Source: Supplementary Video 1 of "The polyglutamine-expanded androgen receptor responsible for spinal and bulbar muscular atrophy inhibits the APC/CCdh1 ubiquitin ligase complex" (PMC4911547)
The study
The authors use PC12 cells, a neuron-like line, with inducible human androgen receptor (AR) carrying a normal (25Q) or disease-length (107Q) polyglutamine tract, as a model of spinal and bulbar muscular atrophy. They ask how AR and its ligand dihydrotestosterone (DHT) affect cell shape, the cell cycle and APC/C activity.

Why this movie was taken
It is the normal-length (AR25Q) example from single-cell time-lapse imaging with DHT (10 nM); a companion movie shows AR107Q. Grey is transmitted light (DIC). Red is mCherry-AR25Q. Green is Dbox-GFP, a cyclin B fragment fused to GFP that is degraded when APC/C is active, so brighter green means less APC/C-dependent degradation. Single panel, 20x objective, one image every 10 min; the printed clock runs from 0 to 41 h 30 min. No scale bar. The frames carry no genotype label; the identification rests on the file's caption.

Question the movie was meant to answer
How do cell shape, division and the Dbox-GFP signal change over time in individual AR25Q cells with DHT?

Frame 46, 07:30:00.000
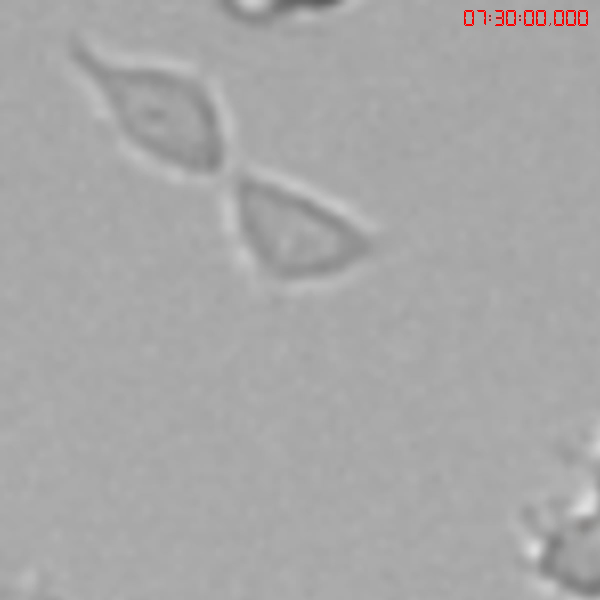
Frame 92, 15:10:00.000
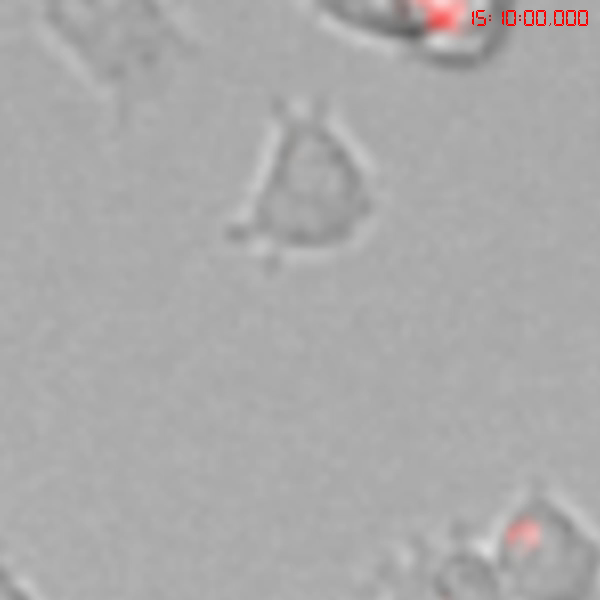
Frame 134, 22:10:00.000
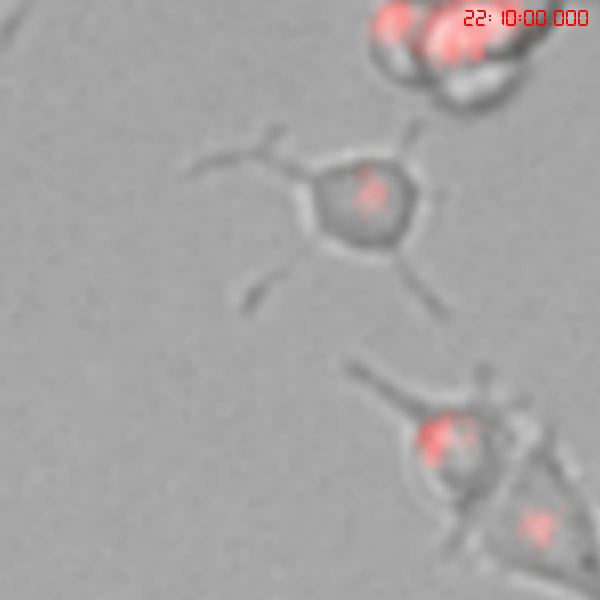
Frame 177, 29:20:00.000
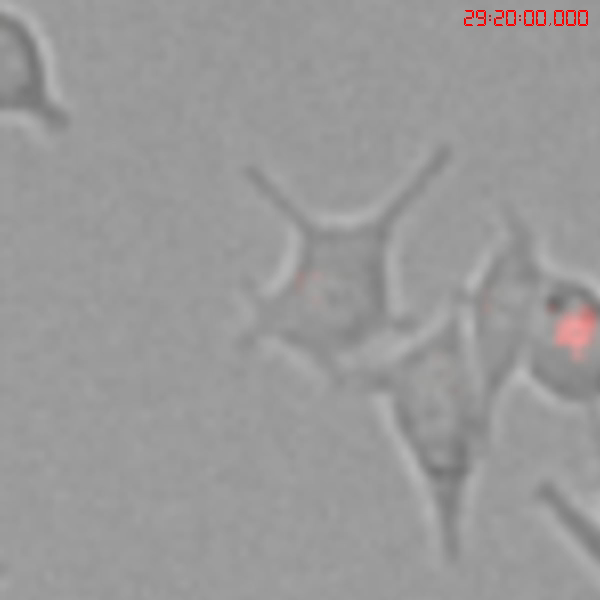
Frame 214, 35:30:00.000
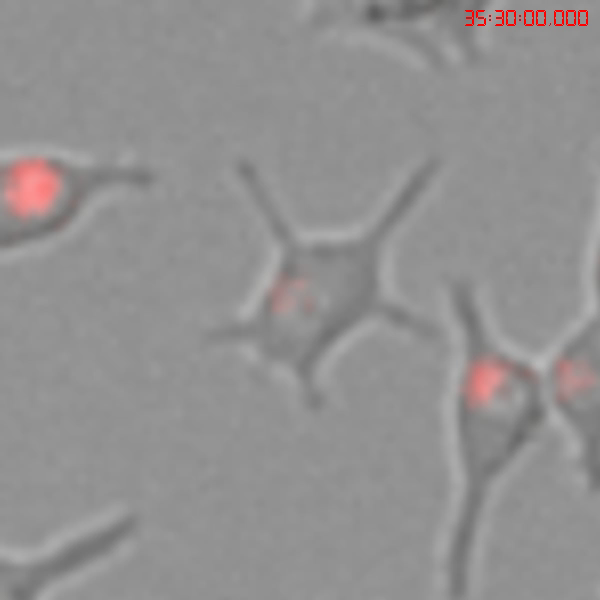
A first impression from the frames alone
The branched 'neurite' probably forms by two separate anchored processes joining at a shared stem, not by tip growth or tip splitting. Seen: at 20:00 (frame 121), just after the body contracted, two separate processes lie on one flank, a short one at a corner and a thin one beside it that seems scarcely connected to the body. At 21:20 (frame 129) and 22:10 (frame 134) the cell has one stem ending in a fork, and the fork's two tips sit almost where the two earlier tips were. What changed is the stem between body and tips. Inference: as the body shifted, the bases of two retraction-type processes zipped into a common stem. This revises my Note 7, which counted the branching as growth. If general, counting branches in still images would overstate neurite branching in moving cells.

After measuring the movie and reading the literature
Cell arm slides onto neighbour, making a Y
In one nerve-like cell, a thin arm already held to the dish swung its base along the cell edge onto a neighbouring short arm, so a Y-shaped "branch" appeared without the long arm having sprouted, and the Y was gone about two hours later.

Not tested, and not testable here: whether the two membranes merged, whether tension drove the event, and how often it happens. The evidence is grey-light images every 10 minutes of one cell.

A forked process on a neuron-like cell is usually read as growth: a tip split, or a side branch sprouted. In the one fork examined (1 of 1), the long arm at least already existed before the fork.

After the cell contracts at frames 115-117 it leaves a thin process pointing left, its far end roughly fixed on the dish. A second, short process appears above it only at 119 and lengthens to 122. At 121 and 122 they are separate. The long process then swings about its far end: 0 degrees at 121, 23 at 122, 47 at 123, while its attachment moves from 181 to 150 degrees around the soma. It is visible in every frame, with line contrast at least three times the largest value the same search finds in empty background for frames 116-130. By 123 it shares a base with the short process. The soma then moves down and right, drawing out a common stem of about 64 pixels by 127. The fork is clear to 130, flickers, and is gone by 136; the kink straightens by 143.

Several measurements are less kind. The halo hides the last pixels of the base in 117-122, so the attachment there is extrapolated. The tip drifts and jumps 15-30 pixels at 134-135. The stem length rises and falls with the soma. The short arm was a new protrusion, not a strand left by retraction, and it cannot be followed through 124-125, so the later spur may be a replacement. A thin web at 123-124 may have helped the join.

The same cell gives a second clear case: at 238 a process leaves the upper-right flank, at 239-240 it joins its neighbour's shaft, and by 241 the side arm is gone. A third, at 226-236, is weak. The one companion movie, sampled, gave none, and one roughly reverse event. So the count is two clear events and one weak, all in one cell. A double tip at 100-111 has an undecided origin.

The paper neither reports nor counts branching; Figure 5D shows this cell at 2.5-hour spacing. Junctions made by joining shafts are established between axons (PMC5478281). This is a small case of a known kind, and no published conclusion depends on it.

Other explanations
1) WEB THEN WITHDRAWAL (about 35% as the local means of joining; compatible with the main reading): a thin lamella fills the angle at 123-124 and withdraws, leaving a Y. For: grey, thick confluence at 123-124; in 226-236 the soma margin withdraws between two processes. Against as the whole story: the long arm is already tilted 23 deg at 122 with the gap still open.
2) SHORT ARM REPLACED (about 35-40%): the spur from 126 is a new sprout at the bend. For: at 124 only a faint nub at about (298,98), at 125 two dark spots; flicker at 131-134. Against: position within about 25 px of the earlier tip. If true, half of the Y is new growth.
3) LONG ARM LOST AND REGROWN FROM THE SHORT ARM (about 7%): needs loss and regrowth to the same tip between 10-min frames; no frame lacks the arm.
4) TIP SPLITTING (<3%): the fork is mid-process and the long arm exists before the stem.
5) ARTEFACT of focus, overlap or jitter (<3%): line depth at least 3 times the null maximum, no repeated frames, coherent sequence.

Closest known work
NEAREST OPENED: PMC5478281 (passages read): axon shafts from olfactory explants zipper and unzipper through adhesion against tension, moving the junction without growth cones. Same: a Y made by shafts joining, not by growth. Differs: axons in a network; here two processes of one PC12 cell, joining from the soma side. It also says force balance at three-way junctions was treated earlier (Bray 1979; Condron and Zinn 1997; Shefi 2004) and that a broken balance quickly shifts branch points; those papers were not opened. LEFT AS NEW: only the setting, a transient fork from same-cell processes in an androgen-treated PC12 cell, seen clearly twice in one cell.
Not opened: PMC11850000 (snippet), in vitro pseudo-unipolarization of dorsal root ganglion neurons; from background knowledge, two soma processes come to share one stem there, but slowly and stably. PMC6043779 (snippet): PC12 neurite tension, not branching. PMC9913450 (snippet): androgen-induced PC12 neurites, nothing on fork origin in the abstract.

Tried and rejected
Sprouting and tip splitting for the long arm: rejected by continuity and rotation. Frame duplication: none. "Both processes are retraction-type": rejected for the short arm, which emerges at 119-122. Lower-right double tip at 100-111: seen in sampled frames only, origin undecided, so possible sprouted forks in this cell are not excluded. Frames 154-217 show mainly separate stable processes in sampled frames. Movie 2: the parallel upper processes at 144-168 belong to neighbouring cells and one disappears rather than merging; 176-214 shows unbranched processes. Searches for retraction-fibre merging and same-cell process fusion gave nothing matching. The second and third cases were judged by eye, not traced. A general claim about inflated branch counts was dropped: it rests on one cell.

